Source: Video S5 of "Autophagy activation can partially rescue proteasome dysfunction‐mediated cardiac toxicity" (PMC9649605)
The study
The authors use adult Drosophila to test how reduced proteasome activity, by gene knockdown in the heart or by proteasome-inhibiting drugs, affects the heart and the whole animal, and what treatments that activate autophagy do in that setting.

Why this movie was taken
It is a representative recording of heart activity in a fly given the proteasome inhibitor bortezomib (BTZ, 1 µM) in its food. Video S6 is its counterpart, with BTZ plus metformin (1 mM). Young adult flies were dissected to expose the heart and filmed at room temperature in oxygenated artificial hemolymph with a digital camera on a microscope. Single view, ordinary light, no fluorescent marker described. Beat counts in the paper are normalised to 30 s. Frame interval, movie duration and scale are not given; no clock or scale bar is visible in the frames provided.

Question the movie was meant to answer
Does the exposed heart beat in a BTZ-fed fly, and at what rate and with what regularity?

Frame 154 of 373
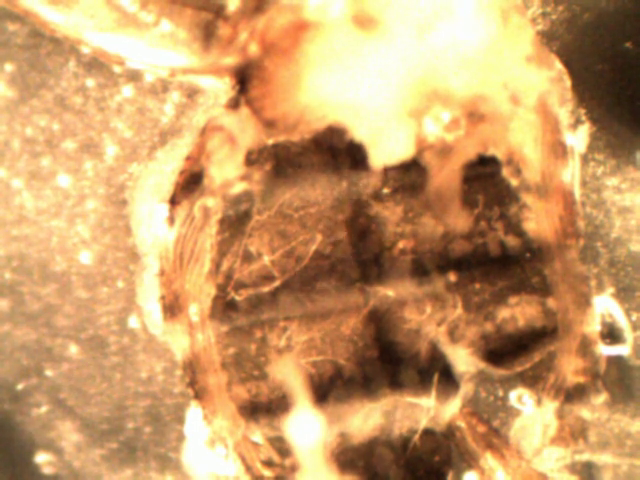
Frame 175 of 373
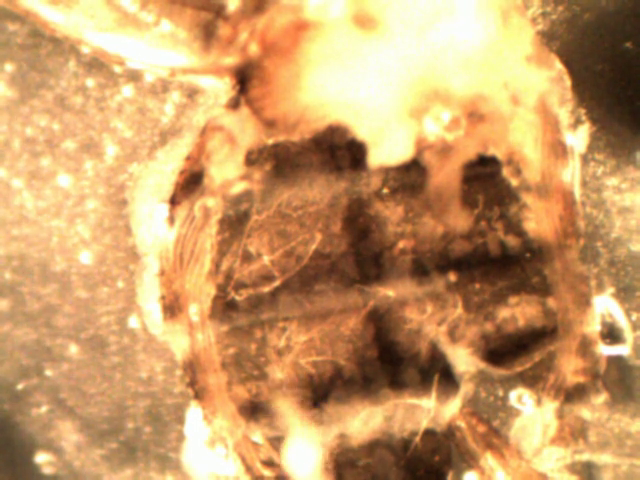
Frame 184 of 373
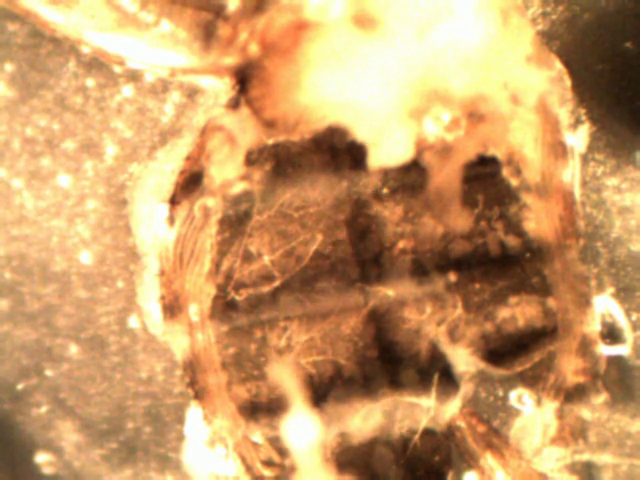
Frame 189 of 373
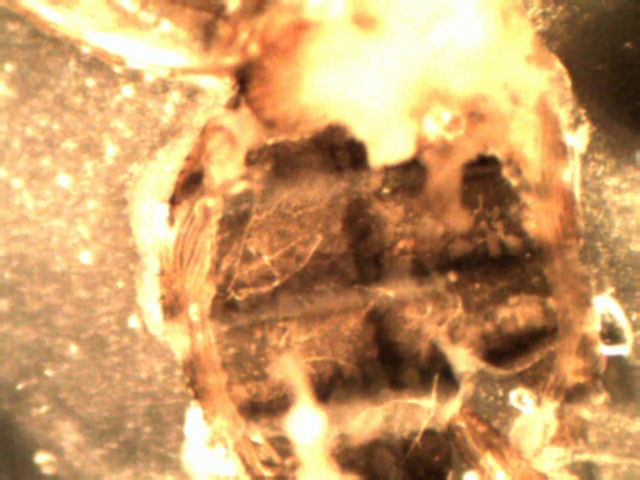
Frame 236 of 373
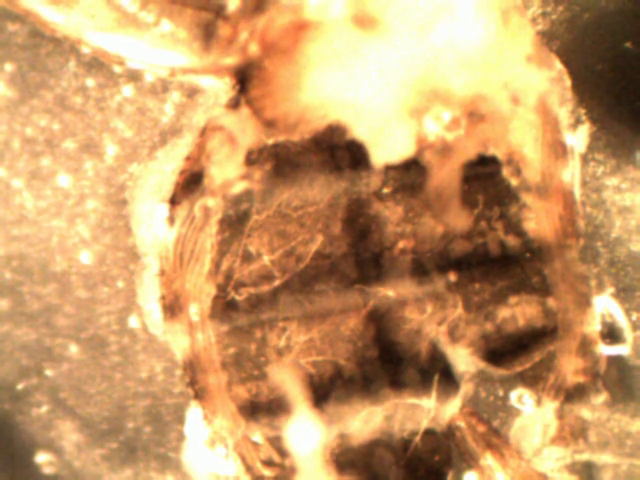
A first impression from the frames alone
After the longest rest, heartbeats fall into groups separated by pauses. Seen: the noted contraction peaks after frame 141 can be grouped as 143-154-163, 184-193-203, 232-240-250-260-269, 293-307-318 and 346-356-368 (end of file). Gaps within groups are about 8-14 frames; gaps between groups are about 21-29, with none between. Group starts are about 41, 48, 61 and 53 frames apart. The notes call the rhythm irregular, but this is more structured than random spacing. Established: adult fly hearts can alternate between anterograde and retrograde beating, driven from different ends of the tube. Inference: the groups could be alternating pacing episodes, an intermittently firing pacemaker, or blocked and dropped beats. Each predicts something different about where contraction starts. There are only five groups, the grouping was made after seeing the data, and bortezomib cannot be assigned as the cause.

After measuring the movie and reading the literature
Drug-fed fly heart beats in loose clusters
In one fly listed as fed the proteasome blocker bortezomib, the last 17 of 24 filmed heartbeats fall into five short runs of three to five separated by four true rests, but this is too few to prove a patterned rhythm, and there is no sign that the beat changes direction between runs.

The decisive test, a long recording of many flies, is not available, and the neutral statistics do not support a patterned rhythm: runs test p = 0.18 and serial correlation p = 0.21 after frame 143, and nothing over the whole film. What follows concerns one fly.

The heart contracts 24 times in 373 frames. Each contraction is sharp and shared by the front chamber, the rear of the visible tube and attached tissue, while the background does not follow. The first reader's beat list is accurate to about a frame. The rests are genuine in the visible tube: inserted beats of 15% size were always recovered, and the largest natural peak in them was under 5%.

From frame 143, 17 beats fall into runs of 3, 3, 5, 3 and 3. Within that section two gap classes fit better than one, but gaps of 15, 18 and 20 frames earlier fill the empty zone, and one broad distribution suffices for the film (p = 0.85). Statistics shaped by the pattern give p of 0.003 to 0.018. Four pauses cannot settle it.

Alternating front and rear pacing predicts a change in which end moves first. The rear leads in 24 of 24 beats, equally in all five groups (p = 0.91). A simulated reversal would have shown at a true delay of 0.1 frame. Dropped beats of a steady clock predict whole multiples; the four pauses are 1.96, 2.26, 2.72 and 2.73. A disturbance needs mention: a bright blob near the rear of the tube makes its largest jump at frame 140, just as the grouped section begins. Its jumps do not predict run starts (3 of 5, 2.1 expected, p = 0.27) or beats (8 of 17, 7.6 expected), and two of four pauses contain none, but a single effect at frame 140 remains possible.

I commit to uneven firing of one dominant site at about 70%, true bursting about 12%. Site, mechanism and drug cause are inferred.

None of the five other movies repeats the pattern. The metformin counterpart has no rests; the control and others are too coarsely sampled for fine comparison.

The paper reports slow, arrhythmic beating after bortezomib and plots it twice, in Fig. 5d,e and Fig. S6C,D. An earlier fly study reports arrhythmia with both inhibitors and asystole at least with carfilzomib. Only the short-run grouping is left, and it is unproven. The file's match to Video S5 rests on its caption link; its image size matches only S6.

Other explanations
1. True slow on-off bursting of the pacemaker: about 12%. For: pattern-fitted tests 0.003-0.018. Against: runs 0.18, serial correlation 0.21, four pauses only.

2. Blocked or dropped beats of a steady clock: about 8%. For: the first pause is 1.96 times the short gap. Against: the others are 2.26, 2.72 and 2.73; no partial contraction of 15% or more in the visible rests. Block leaving no visible movement, or a source off-screen, is untested. The shortening-gap pattern of sinoatrial Wenckebach fits poorly.

3. Mechanical disturbance: about 7%. A bright blob enters near the rear of the tube from about frame 85 and makes its largest jump at frame 140, one frame before the grouped section starts. For: 3 of 5 run starts follow a blob jump within 8 frames. Against: chance expectation is 2.1 of 5 (p = 0.27); all beats 8 of 17 against 7.6 expected (p = 0.55); two of the four pauses contain no jump and end without one; several jumps inside rests are followed by no beat for 12-19 frames. So beat-by-beat triggering is not supported, but a one-off effect at frame 140 cannot be excluded.

4. Alternating front and rear pacing: about 2%. Against: 24/24 same sign, groups equal (p = 0.91), reversal would have been detected down to about 0.1 frame delay.

5. File artefact (duplicates, background change): under 1%.

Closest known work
Nearest opened: PMC5736585 (heart passages read), Drosophila CFZ vs BTZ. Same: reduced beats and arrhythmia with either drug, with asystole periods at least in CFZ flies. Left over here: runs of three to five beats, and no direction switch, in one fly.

PMC4087024 (passages read): more asystoles (period over two SD above mean), ectopic beats and arrhythmia in old flies. Same: pauses among beats. Differs: ageing, calcium imaging.

PMC5459509 (passages read): sei and KCNQ mutant hearts show bursts of action potentials matching movement 1:1. Same: clusters. Differs: fused, fibrillatory events (about 0.4 s in sei); here beats relax between.

PMC12905712 (not opened; search opening): human sinoatrial Wenckebach gives grouped beats; poor fit here.

PMC6121077 (not opened; search opening): mosquito heart alternates direction; not seen here.

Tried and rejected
Direction switching between runs (24/24 same sign; with simulated positive control). Weak beats hidden in visible rests. Whole-number pauses. Serial dependence and runs tests: not significant. Blob jumps as beat trigger: not significant; blob activity vs gap length rho 0.19, p = 0.46. Contraction duration rising with the preceding gap: whole film rho 0.50-0.55 (p 0.007-0.016) but p 0.15-0.33 within the grouped section, not claimed. In S2 a rear patch keeps moving while the front is silent; its tissue identity was not settled, so no conduction block is claimed. A check returned nothing and was replaced by a check. My first version called the blob excluded on too little evidence; it is now tested and only partly excluded.

